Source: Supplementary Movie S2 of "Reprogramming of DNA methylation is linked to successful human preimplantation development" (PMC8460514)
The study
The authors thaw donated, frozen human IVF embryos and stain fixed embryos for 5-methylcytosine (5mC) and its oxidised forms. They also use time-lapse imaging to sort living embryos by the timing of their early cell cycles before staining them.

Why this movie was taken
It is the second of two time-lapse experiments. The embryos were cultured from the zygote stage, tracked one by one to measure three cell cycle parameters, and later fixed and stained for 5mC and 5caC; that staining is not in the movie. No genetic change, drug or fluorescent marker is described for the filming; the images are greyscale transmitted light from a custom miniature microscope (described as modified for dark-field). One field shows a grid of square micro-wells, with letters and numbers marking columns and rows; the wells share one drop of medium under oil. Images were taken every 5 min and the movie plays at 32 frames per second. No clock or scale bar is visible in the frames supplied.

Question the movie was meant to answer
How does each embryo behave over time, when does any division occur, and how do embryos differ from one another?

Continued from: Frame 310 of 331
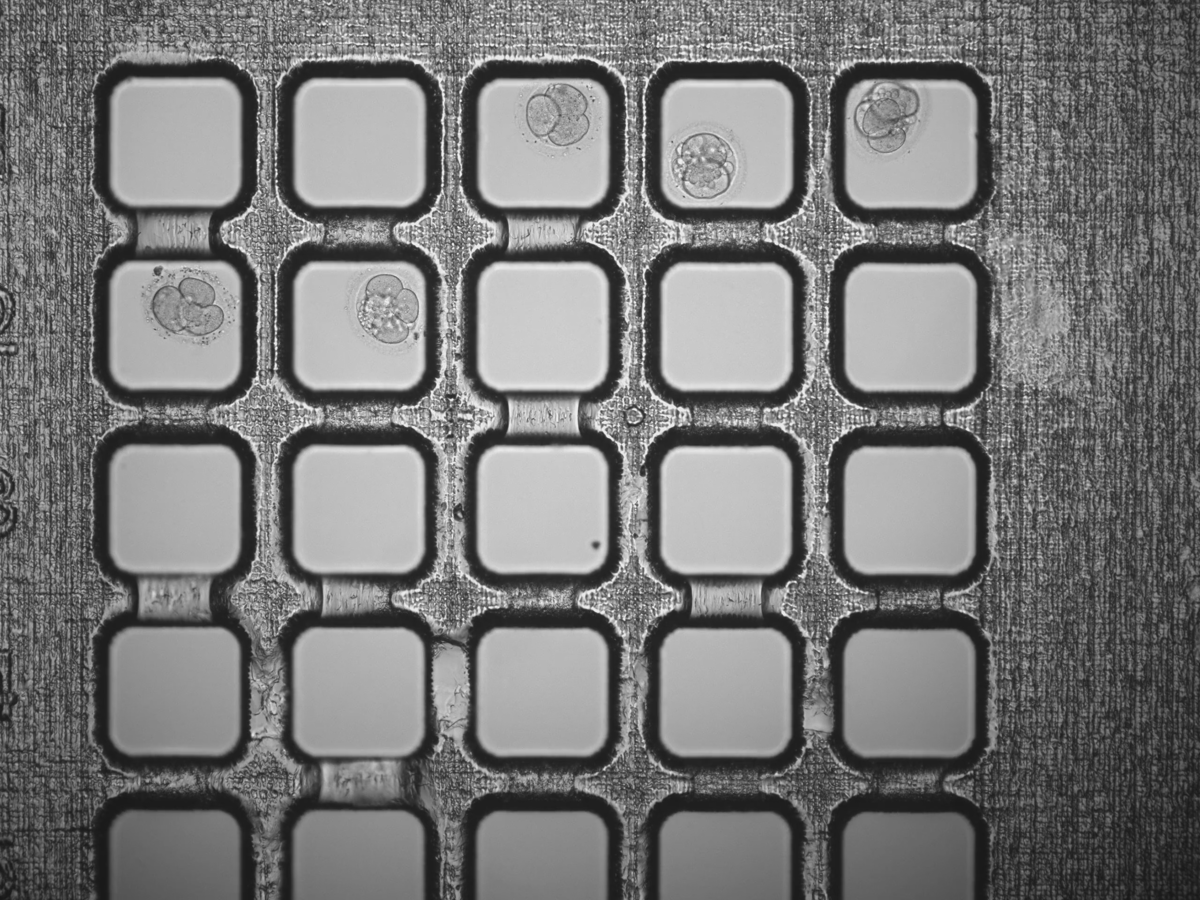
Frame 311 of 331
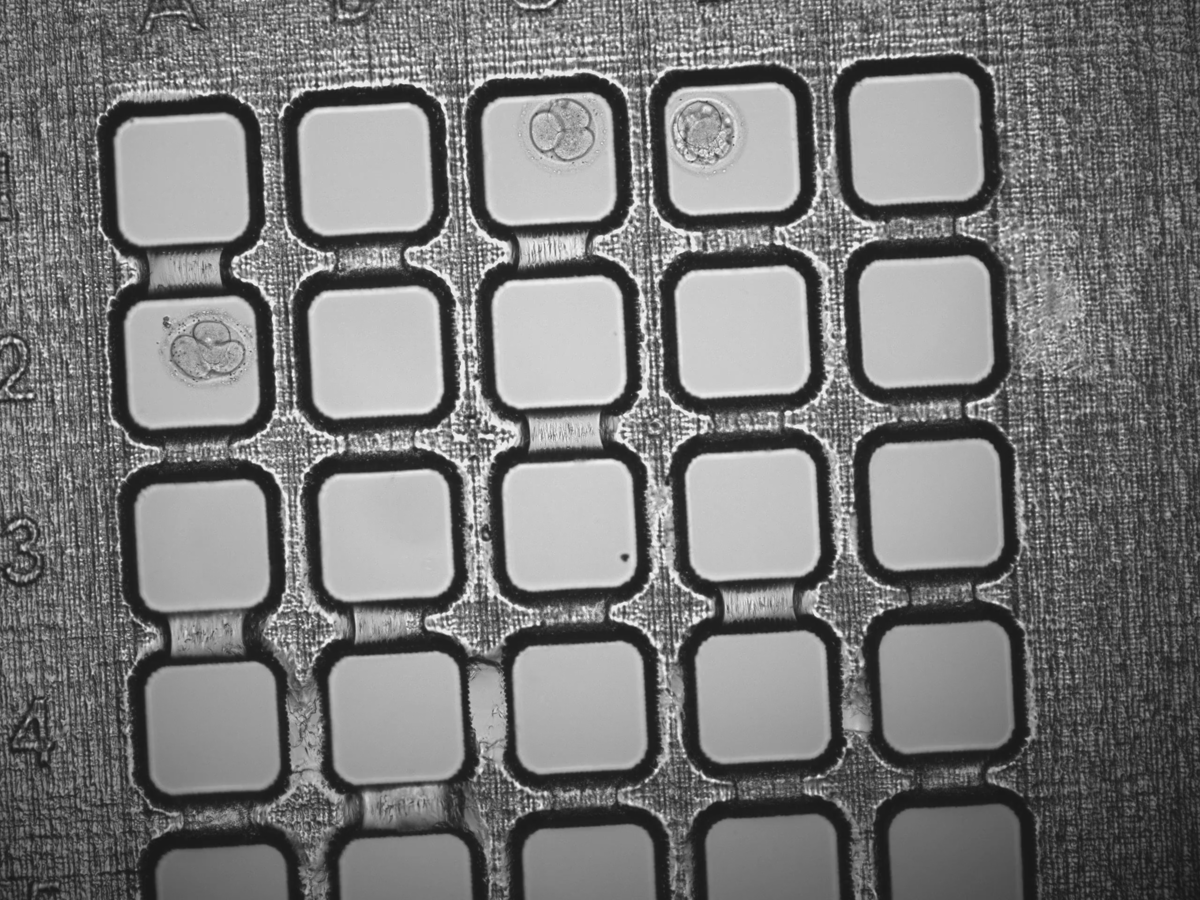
Two more embryos leave the culture in this step: the vacuolated one and the second of the second row. Their wells are empty, with no zona or debris left behind, so they were almost certainly lifted out, probably for fixation. Both had recently reached about four cells through their second cleavages, so they may have been taken for reaching a chosen stage, but that is a guess. The record ends before it can show whether the bubbly mass beside the second embryo's newest cell settles into a smooth blastomere.

The three left behind show no clear new division. The first second-row embryo keeps three main blastomeres, now more evenly arranged, and a fourth could be hidden beneath. The third top-row embryo still holds three smooth profiles, consistent with a long interphase or arrest after its three-way cleavage. The fourth top-row embryo now shows its two large outlines overlapping inside a ring of small compartments, as expected if it was turned, though reshaping cannot be excluded. The whole plate has rotated, so handling explains these new views, and another filming pause is likely.

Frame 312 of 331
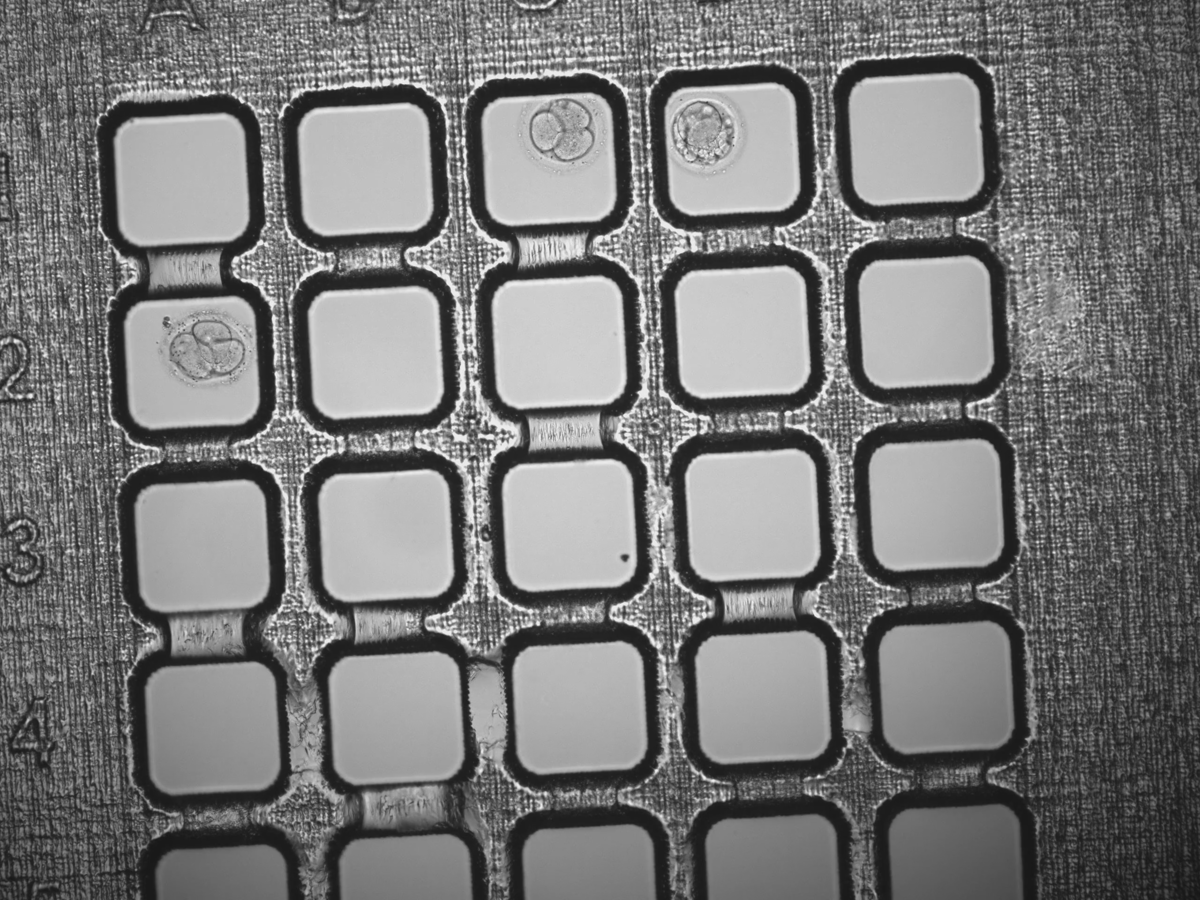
None of the three remaining embryos clearly divides over this step. The first embryo of the second row keeps three main blastomeres, but their contacts shift slightly and the boundary between the lower two looks a little different. Newly divided blastomeres often slide and settle against each other as cortical tension and adhesion rebalance, so this may be the tail of its recent division, though slight rolling after handling would look the same. A fourth cell is still neither shown nor excluded.

The third top-row embryo holds its three smooth-edged profiles, leaving long interphase and arrest equally open. The fourth keeps its two overlapping large outlines inside the same ring of small compartments. That persistence favours turning during handling over active reshaping as the source of its new appearance, and it fits stable fragments better than the short-lived blebs suspected in the embryo now removed. None of the three shows collapse or lysis after the disturbance.

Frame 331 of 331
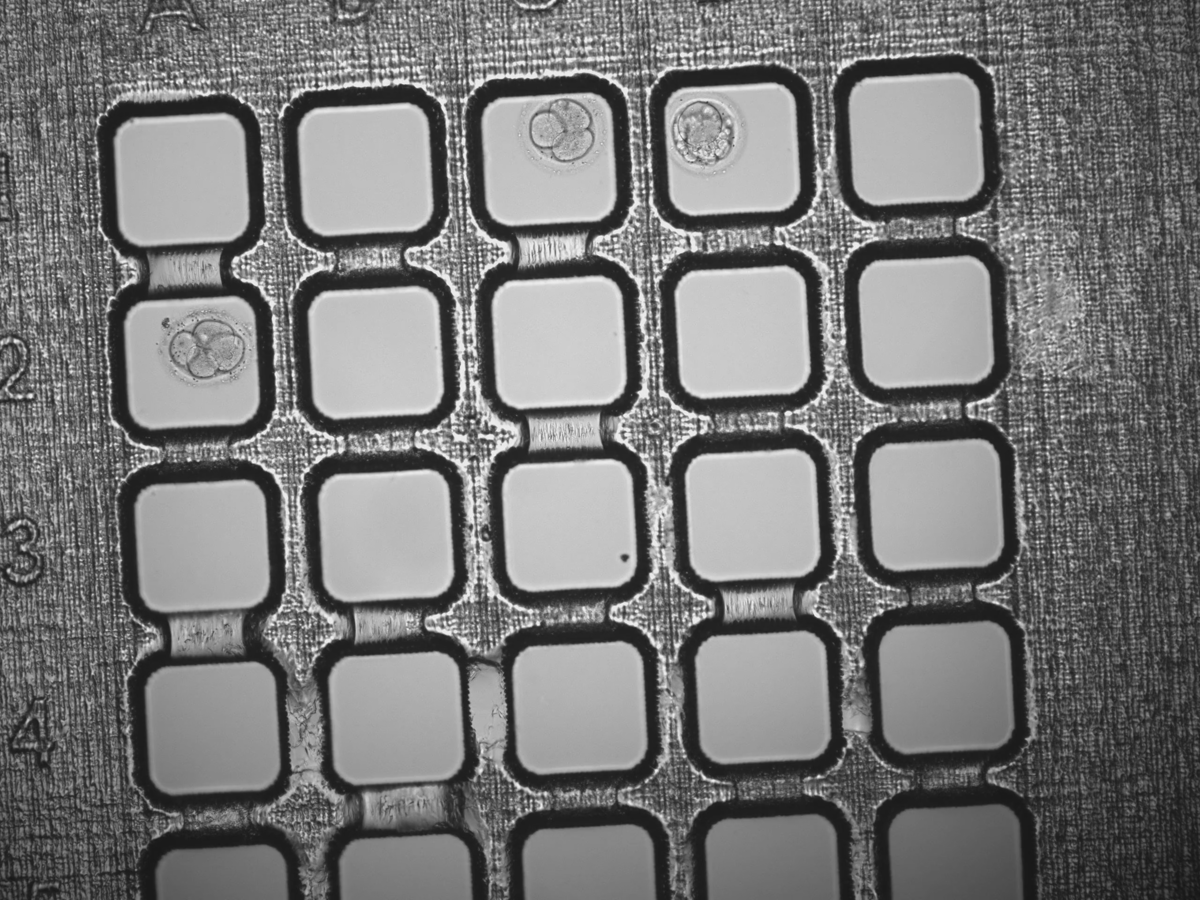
The first embryo of the second row completes its second round of cleavage, going from three main blastomeres to about four. Its internal boundaries remodel within 15 min, and by 25 to 30 min a small rounded cell bulges beside the left-hand blastomere. The four profiles then settle against each other over the next hour, probably as cortical tension relaxes and cell contacts spread. The undivided sister of the earlier division supplies the new cell, about 85 min after the first sister (longer if filming paused). Sisters sharing one cytoplasmic history thus stay fairly synchronous; in other work the step from three to four cells takes about 2.5 h on average in embryos that reach blastocyst (PMC4074839). The contact shifts I called the tail of the earlier division may instead have been the lead-up to this one.

The third top-row embryo keeps three profiles about 12.5 h after its abnormal cleavage; others took that long between divisions, so arrest is unproven. The fourth keeps its two large outlines and fragment ring with little change. Filming ends with both fates open.

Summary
Each zygote divides its stored cytoplasm inside a fixed zona: it copies DNA unseen, enters mitosis as pronuclear envelopes break down, then cleaves, probably by actomyosin constriction. These early cycles are known to run mainly on maternal RNA and protein. All ten begin as single cells. The fourth second-row embryo loses its central body, then cleaves first, at about 6.5 h. Others divide or fragment over the next 10 h, and by about 17 h all ten have begun to cleave. Where pronuclear loss can be seen, cleavage usually follows 2.2 to 3 h later (about 4.5 h in the third second-row embryo, which fragments), so embryos differ more in when they enter mitosis than in how long it takes. The earliest divider starts its second division near 18 h, nearly 12 h after its first; the second top-row and last second-row embryos follow by 21 h. Five embryos are removed by about 21 h and two more by about 26 h, probably for fixation. The first second-row embryo reaches about four cells by about 27 h, while the third and fourth top-row embryos remain three-celled and fragmented. Times assume 5 min per frame; later ones are minimum values because filming may have paused.

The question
Partly answered. The embryos clearly differ in timing and manner of division despite shared medium. Frames 1 to 86 show the waiting period and the first cleavage; frames 86 to 212 show the other first cleavages, spread over roughly 10 h, some orderly, others multi-way or fragmenting. Frames 212 to 255 show second divisions in three embryos, 11 to 12 h after their first. Frames 266 to 331 show second cleavages in three more, with sister blastomeres dividing about 1 to 2 h apart. Overlap and fragments obscure cell counts, early removal cuts several records short, and possible pauses weaken late intervals. All three timing parameters are therefore not recoverable for every embryo.

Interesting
1. The third top-row embryo cleaves late, first into unequal cells and about 35 min later into three smooth ones, and keeps three to the end. The gap is too short for a new cell cycle, so one tripolar mitosis could have missegregated chromosomes; direct three-way division of zygotes is linked to genome loss and arrest in other work (PMC5575028). Fairly sure of three cells, unsure of the cause; live chromatin and tubulin imaging, then single-cell sequencing, would test it.

2. The second embryo of the second row covers one dividing blastomere with vesicle-like compartments (frame 270), which a smooth cell replaces within about 35 min. Unstable cortical actomyosin may make blebs that retract after cytokinesis, so fragment scores could depend on when they are taken. Moderately sure, since focus and rotation contribute; membrane and myosin imaging in three dimensions would separate blebs from detached fragments.

3. The vacuolated embryo puts most vacuoles into one half at first cleavage, yet both halves divide again, some 14 and 15 h later. Vacuoles may not block the cycle but could slow it or create unequal sisters. Fairly sure of division, less of inheritance, because the other half later fills with vesicle-like bodies; tracking vacuoles and comparing sisters' DNA content and later development would test it.

